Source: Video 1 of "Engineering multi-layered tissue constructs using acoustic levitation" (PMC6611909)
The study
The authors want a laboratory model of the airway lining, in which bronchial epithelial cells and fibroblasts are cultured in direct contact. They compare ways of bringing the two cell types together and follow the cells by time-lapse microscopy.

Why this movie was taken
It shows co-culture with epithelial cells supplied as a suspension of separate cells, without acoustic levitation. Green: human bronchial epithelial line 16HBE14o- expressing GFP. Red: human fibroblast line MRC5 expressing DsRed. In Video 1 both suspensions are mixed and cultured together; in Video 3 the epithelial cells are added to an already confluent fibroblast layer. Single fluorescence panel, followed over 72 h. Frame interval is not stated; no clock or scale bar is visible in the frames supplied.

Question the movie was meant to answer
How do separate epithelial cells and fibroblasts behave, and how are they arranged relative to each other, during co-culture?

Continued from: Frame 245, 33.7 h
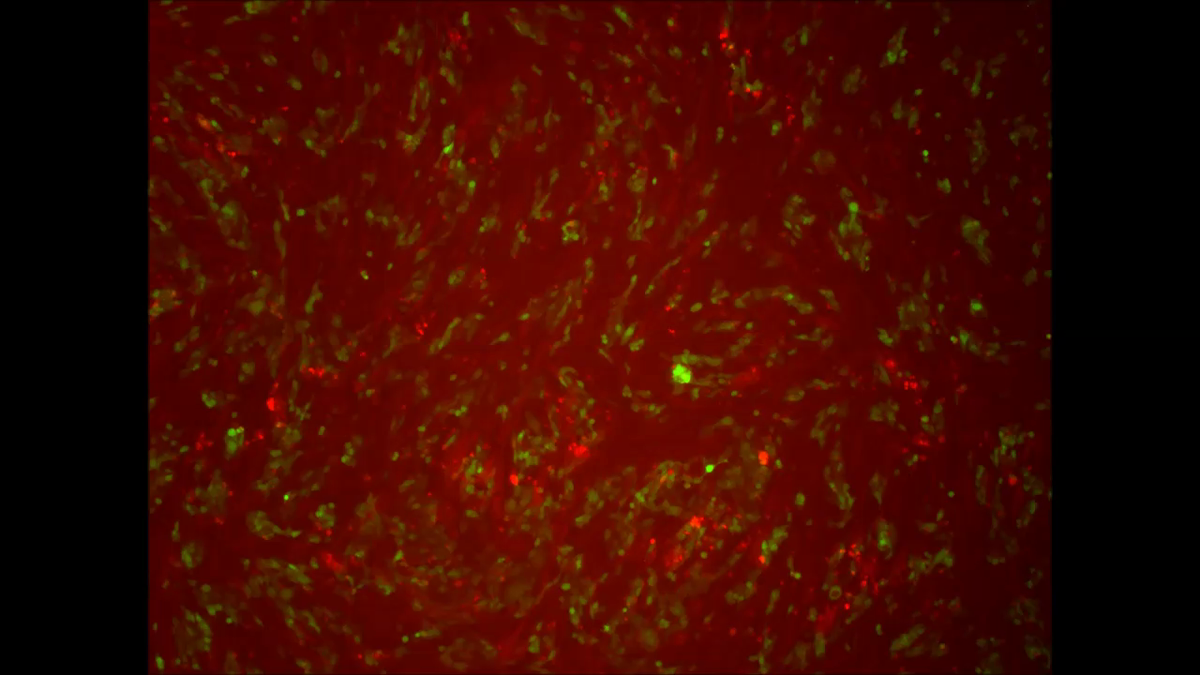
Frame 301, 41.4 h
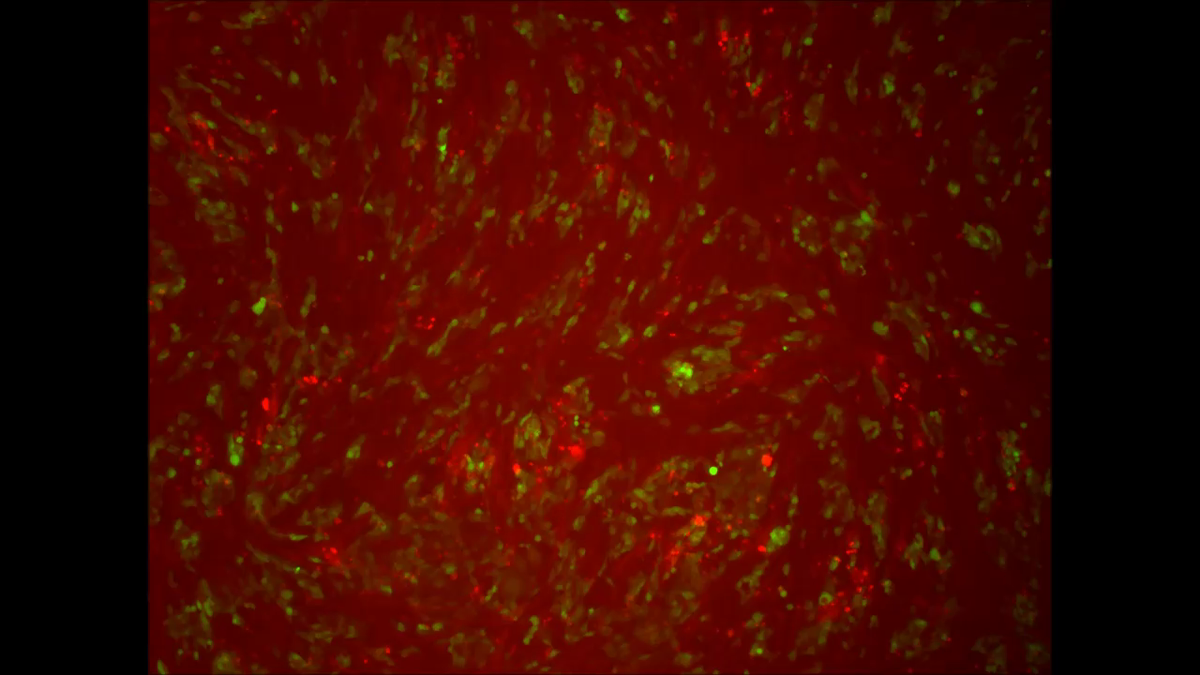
The epithelial cells are now turning contacts into flat, cohesive islands. The bright right-hand clump, compact through about 34.9 h, gains a widening fringe from 36.3 h and by 41.4 h is a broad, flattened island with only a small bright core. Cells at its margin are probably gaining grip on the fibroblasts or their matrix, and neighbouring cells may be joining it. Its cohesion therefore delayed spreading rather than preventing it.

Left of it, beside DsRed-bright fibroblasts, a loose epithelial group closes into a denser rounded island by about 37.5 h, as expected if cadherin junctions tighten. At lower left, a patch that already had a short strand at 33.7 h draws it out to nearly twice that length by 36.3 h, and the strand later curves, so guidance still competes with cohesion. Stretches without epithelial cover remain between groups.

The single bright cell below the clump loses its process and becomes round by 38.8 h, staying so without dividing. A prolonged mitosis, stress or early death are all possible.

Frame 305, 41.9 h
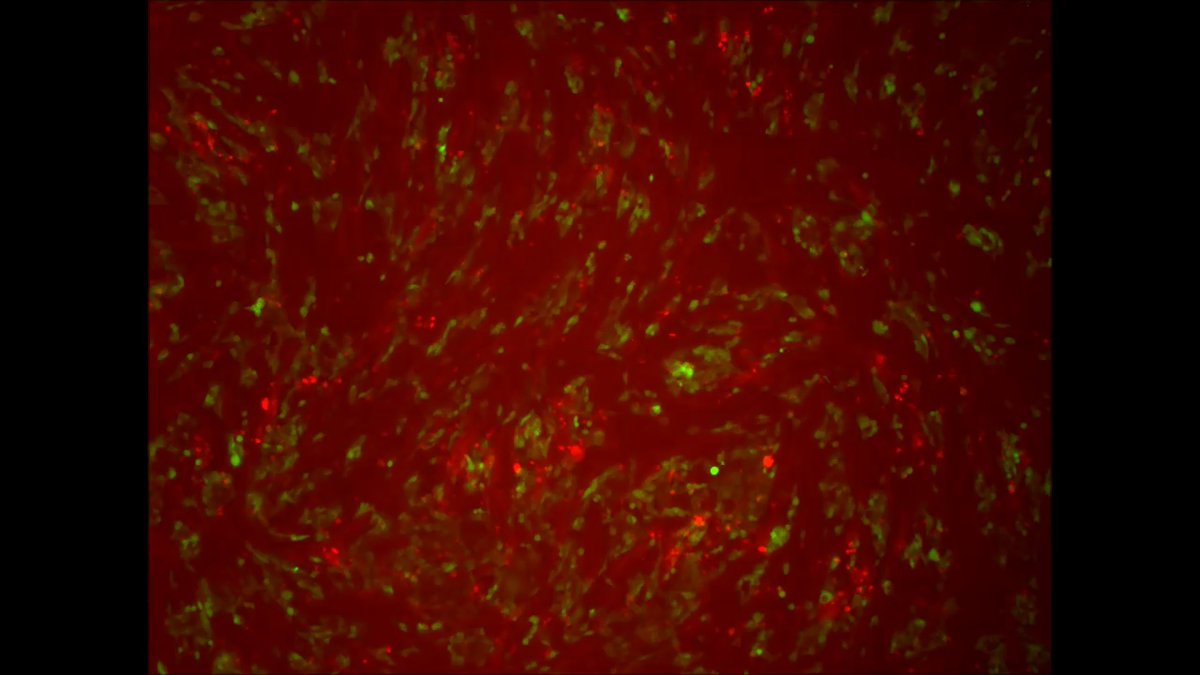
The co-culture is largely holding its arrangement: over half an hour the epithelial islands keep their outlines and neighbours, and no group merges or breaks up. The recently flattened right-hand island keeps its broad fringe and small bright core, so its spreading was not a brief fluctuation; its cells probably now have stable grip beneath and cadherin contacts between them. To its upper right, islands with brighter cells around a dimmer middle also persist. Those middles may hold thinner, spread cells or exposed fibroblasts, which this view cannot separate.

One bright epithelial cell at the left, compact until 41.5 h, looks more angular, with short points, from 41.8 h. This fits new actin-driven protrusions, so individual cells can change shape within minutes while islands reorganise over hours.

The single bright cell below the island stays round without dividing; half an hour more does not decide between prolonged mitosis, stress and dying. DsRed dims slightly across cells and background, so it does not indicate fibroblast loss.

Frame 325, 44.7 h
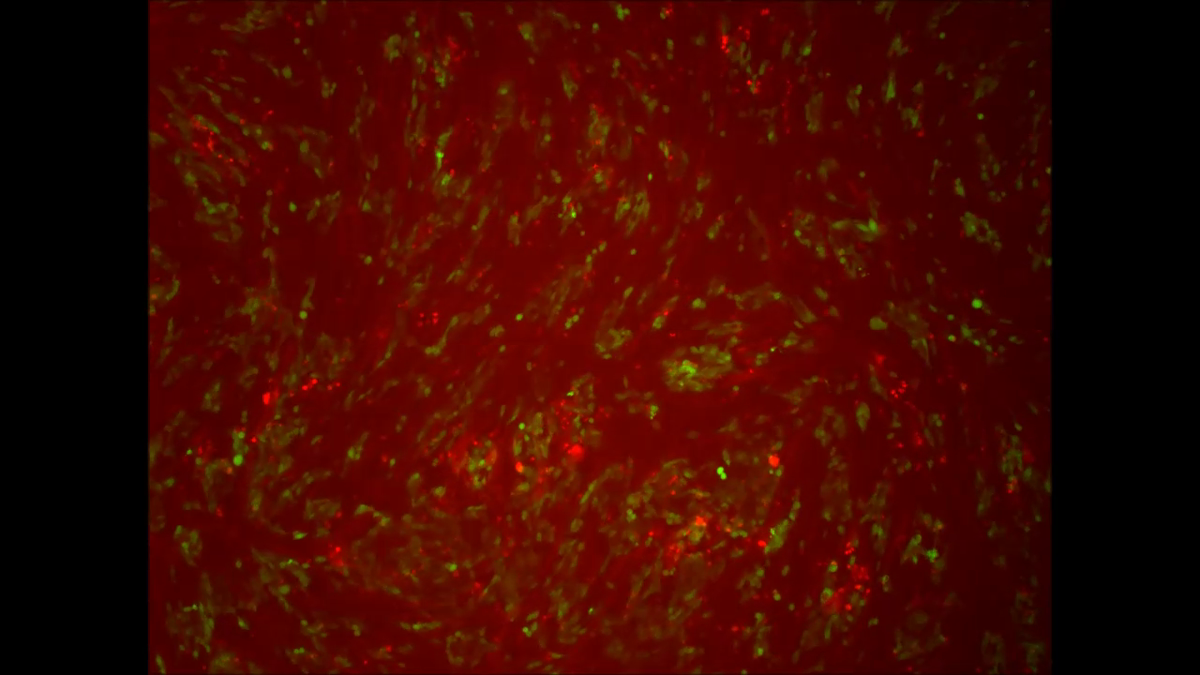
A single epithelial cell that had been round for hours has become a pair. The bright round cell below the right-hand island becomes two-lobed by 42.9 h and is a pair of similarly sized, touching bodies by 43.3 h; the pair then turns but stays together. Cytokinesis after a prolonged mitotic arrest would look like this, but so would a stressed cell pinching into two. The cell stayed round for about four hours and neither body has respread by 44.7 h, so a normal division is uncertain.

The right-hand island keeps flattening: its bright core fades into the broader patch by 44.7 h, probably as its last piled-up cells thin out or move into the layer. The angular epithelial cell at the left also becomes broad and dim, supporting the earlier reading of protrusion and spreading.

Just below the island, a small epithelial cell puts out a lobe at about 42.5 h and is several bright specks by 43.4 h, which may be blebbing or death. Stretches without epithelial cover still separate the islands.

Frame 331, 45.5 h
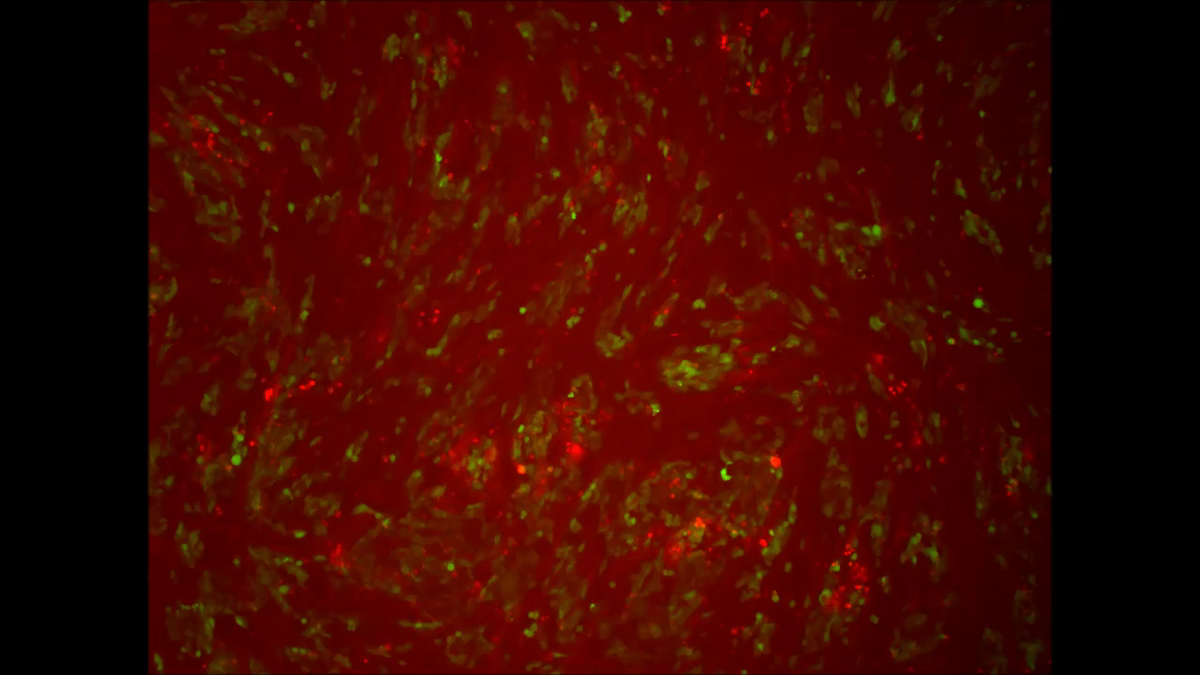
The epithelial islands hold their outlines and contacts over this 50 minutes, while a few individual cells change shape. The bright pair below the right-hand island stays together, but its two bodies no longer match: by 45.5 h one remains a compact dot and the other is a thin crescent curving beside it. Two healthy daughters would be expected to flatten side by side, so a normal division looks unlikely. Unequal or failing division, fragmentation of a dying cell, or one body starting to spread are all possible.

In the island up and to the right, an epithelial cell that was drawn out at 44.7 h becomes a compact, bright, round body by about 45.4 h. Pulling in its adhesions while staying among its neighbours fits rounding before mitosis, though early death looks the same at this stage.

The right-hand island stays broad. DsRed dims across cells and background together, so it does not indicate fibroblast loss, and stretches without epithelial cover still separate the islands.

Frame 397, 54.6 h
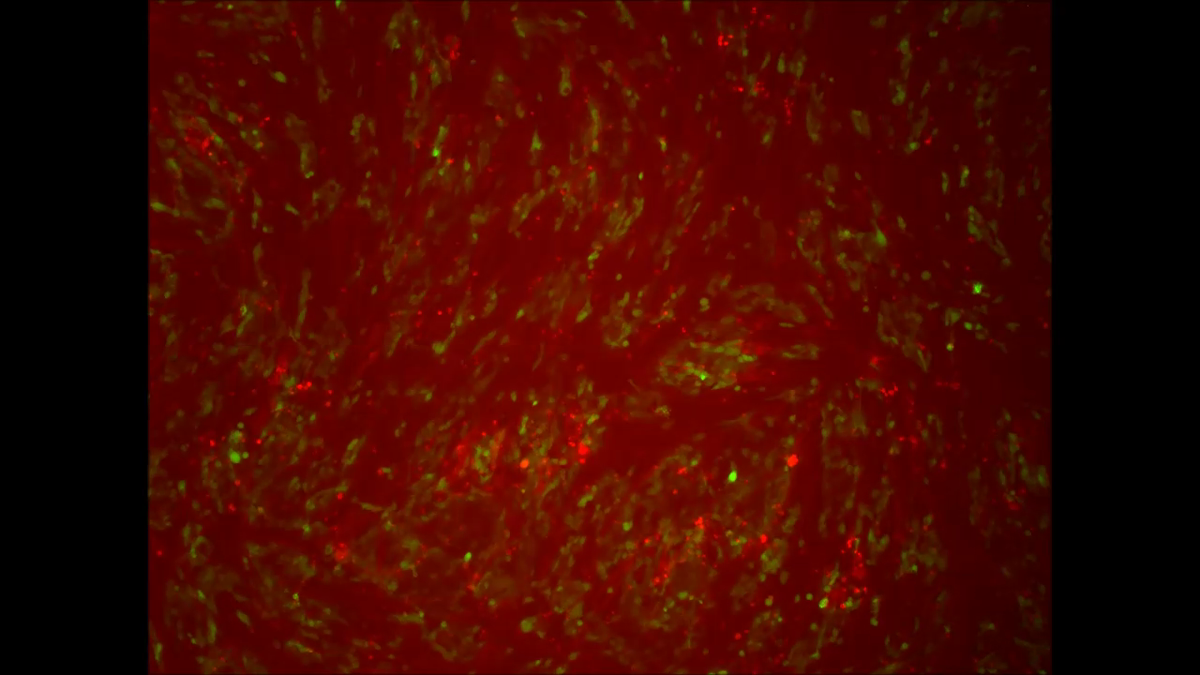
The epithelial cells begin to cover more of the fibroblasts. From about 49 h, after nearly a day of little change, the gaps between epithelial groups start to fill, mainly below the right-hand island, where patches touch and join. That island also gains about a quarter in area from 47.4 to 54.6 h while its GFP thins, chiefly on the side facing aligned fibroblasts, where its cells draw out in parallel. Spreading along fibroblasts or their matrix is the likely cause; division may add cells. Farther left, a rounded island loses its sharp outline as the DsRed-bright cluster beside it breaks into a string of smaller bodies. The two may be remodelling together, or those fibroblasts may be fragmenting.

The bright pair below the island is one compact body by 47.0 h and remains so, later with a short tip. Two separate daughters are therefore unlikely; failed division or a stressed, dying cell fits better. The cell that rounded in the upper-right island respreads from about 48.0 h and is angular and dimmer by 54.6 h, which argues against early death, but no daughter pair is evident.

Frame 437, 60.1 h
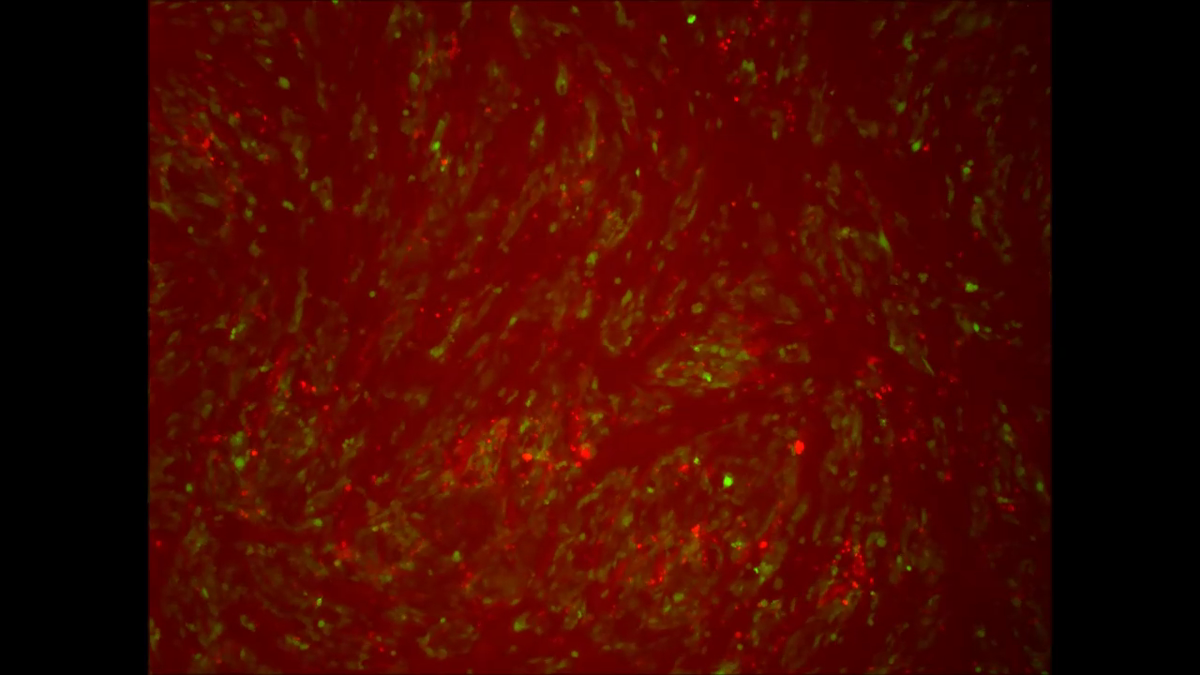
The epithelial cover keeps filling in, most clearly below the right-hand island, where patches now adjoin into a broad territory crossed by narrow dark bands that follow the fibroblast streams. The right-hand island keeps its broad, tapered shape, still slowly enlarging, and a dim epithelial patch along its upper side draws close to it. Its outlying strand toward the right instead becomes a short, rounded group with a clearer gap beside it by 60.1 h. Spreading therefore closes most gaps, while cadherin cohesion may pull cells apart at a weak link.

Just left of it, and at the lower edge, epithelial cells outline loops with dim middles. Margin cells may be thicker or aligned around thin, spread neighbours, or may encircle fibroblasts.

The bright cell below the island loses its upper tip by about 56.4 h, but it has a thin process on the other side from about 55.2 to 57.0 h and a short one again from about 59.7 h, so it is still probing its surroundings, which argues against a dying cell. The DsRed-bright body beside it moves away from it, and the string farther left becomes less scattered, with a larger body at its lower end. This differs from whole-field drift and suggests local fibroblast movement or clumping of debris.

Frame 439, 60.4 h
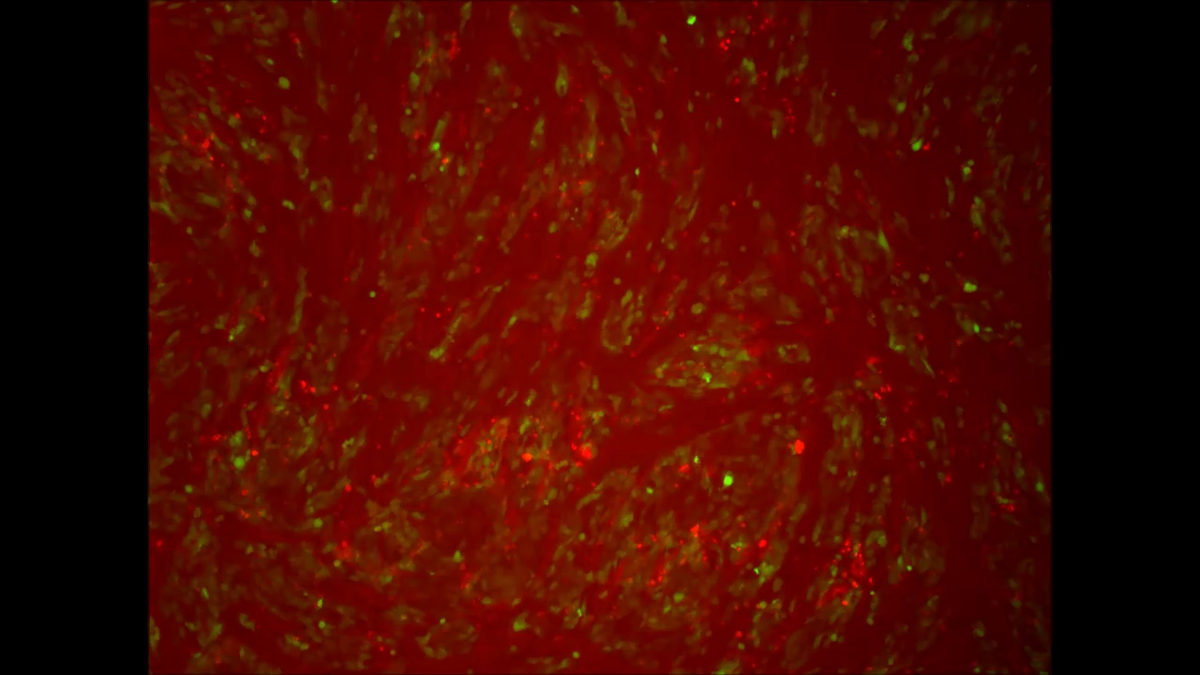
The co-culture holds its arrangement over these roughly 20 minutes: the epithelial patches keep their outlines and neighbours, and the dark bands along the fibroblast streams still cross them. The tapered right-hand island and the short, rounded group beside it neither rejoin nor move further apart. Cadherin cohesion within each group is probably balanced for now against traction along the fibroblasts, though 20 minutes is too short to tell balance from slow movement.

The loops with dim middles also persist, which fits a settled arrangement of margin and inner cells better than a passing change of shape. The compact epithelial cell below the island keeps a short, thin process, so it is probably alive and attached, though its body has not respread. The DsRed-bright body near it, which had been moving away, now stays in place, so that movement was slow or has paused. Fibroblast streams look slightly crisper across the centre, more likely from a step up in signal than from remodelling.

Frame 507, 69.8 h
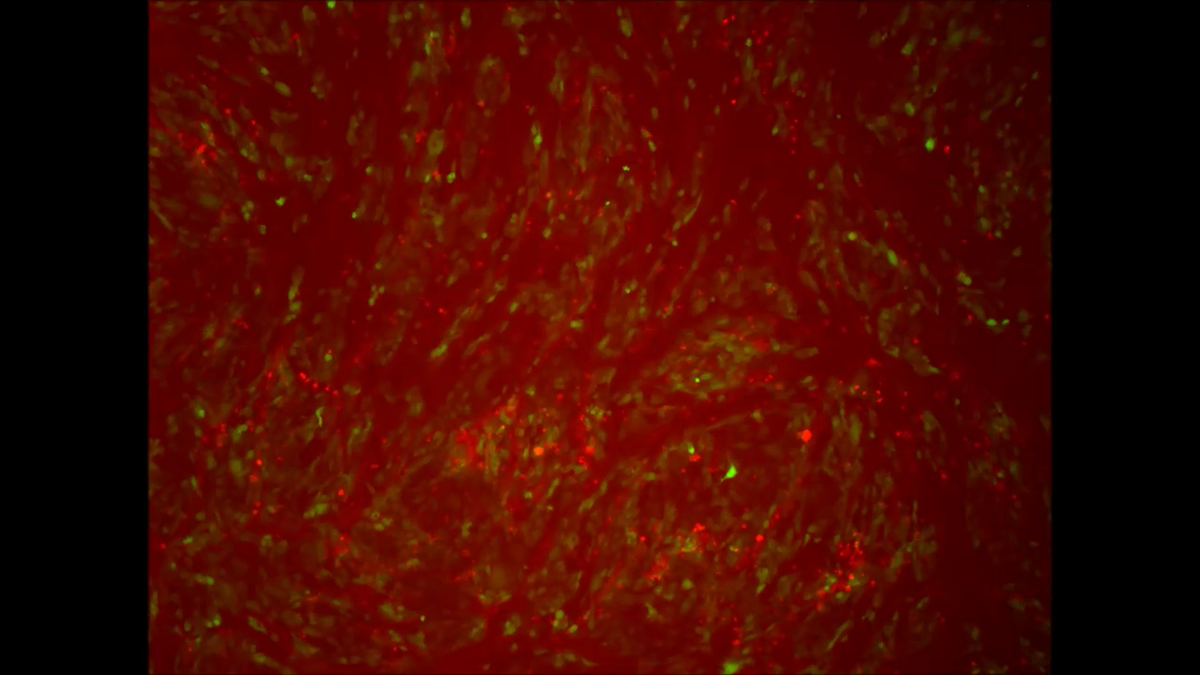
The epithelial cells now cover much of the fibroblast layer in part of the field. Below and around the right-hand island, patches have joined until only narrow dark bands, running with the fibroblast streams, still divide them; toward the top, islands and files remain separate. The right-hand island keeps roughly its area until about 68 h, loses its dense lower edge, becomes more even, and by 69.8 h touches patches beside it. Thinning and spreading along the fibroblasts or their matrix would produce this joining, with division as a possible source of further cells. The loop just left of the island opens into short files, so that arrangement was less settled than it appeared. Contact with fibroblasts still sets direction, since the patches are drawn out along the streams.

The bright epithelial cell below the island lengthens its short process from about 61.4 h, is a spindle by 65.1 h and is pointed and angular by 69.8 h. A dying cell would not be expected to do this: it has regained protrusions and grip after its long rounding, though failed division earlier remains possible.

Near 70 h, epithelial cells supplied singly form a patchy, partly joined cover interleaved with fibroblast streams rather than a clean upper layer.

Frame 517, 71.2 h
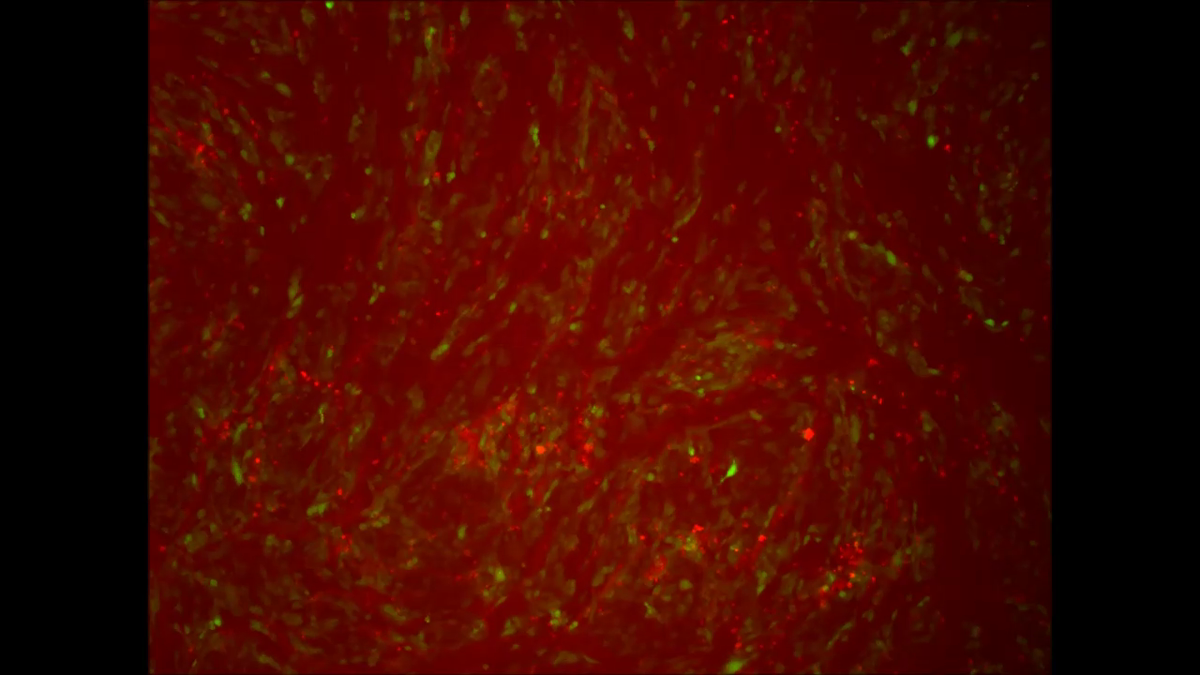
The co-culture is nearly stationary over this 1.4 h. The right-hand epithelial island remains a broad, tapered patch beside a dark band that follows the fibroblasts, and the short files to its left neither close into a loop nor scatter further. Below the island the joined patches keep their contacts, so the filling in seen by 69.8 h was not momentary.

The bright epithelial cell below the island changes from a broad wedge to a slimmer, tapered body, and its tail lengthens by 71.2 h. Its body barely moves, so it is probably contracting and redistributing its grip rather than migrating far; the continued reshaping supports recovery over death. Lower in the centre, a dim epithelial patch develops a brighter, denser middle from about 70.5 h, perhaps as cells crowd together or one begins to round.

The DsRed-bright bodies keep their places. Near 72 h, epithelial cover is nearly continuous in places and broken into islands and files elsewhere, with fibroblast streams running between.

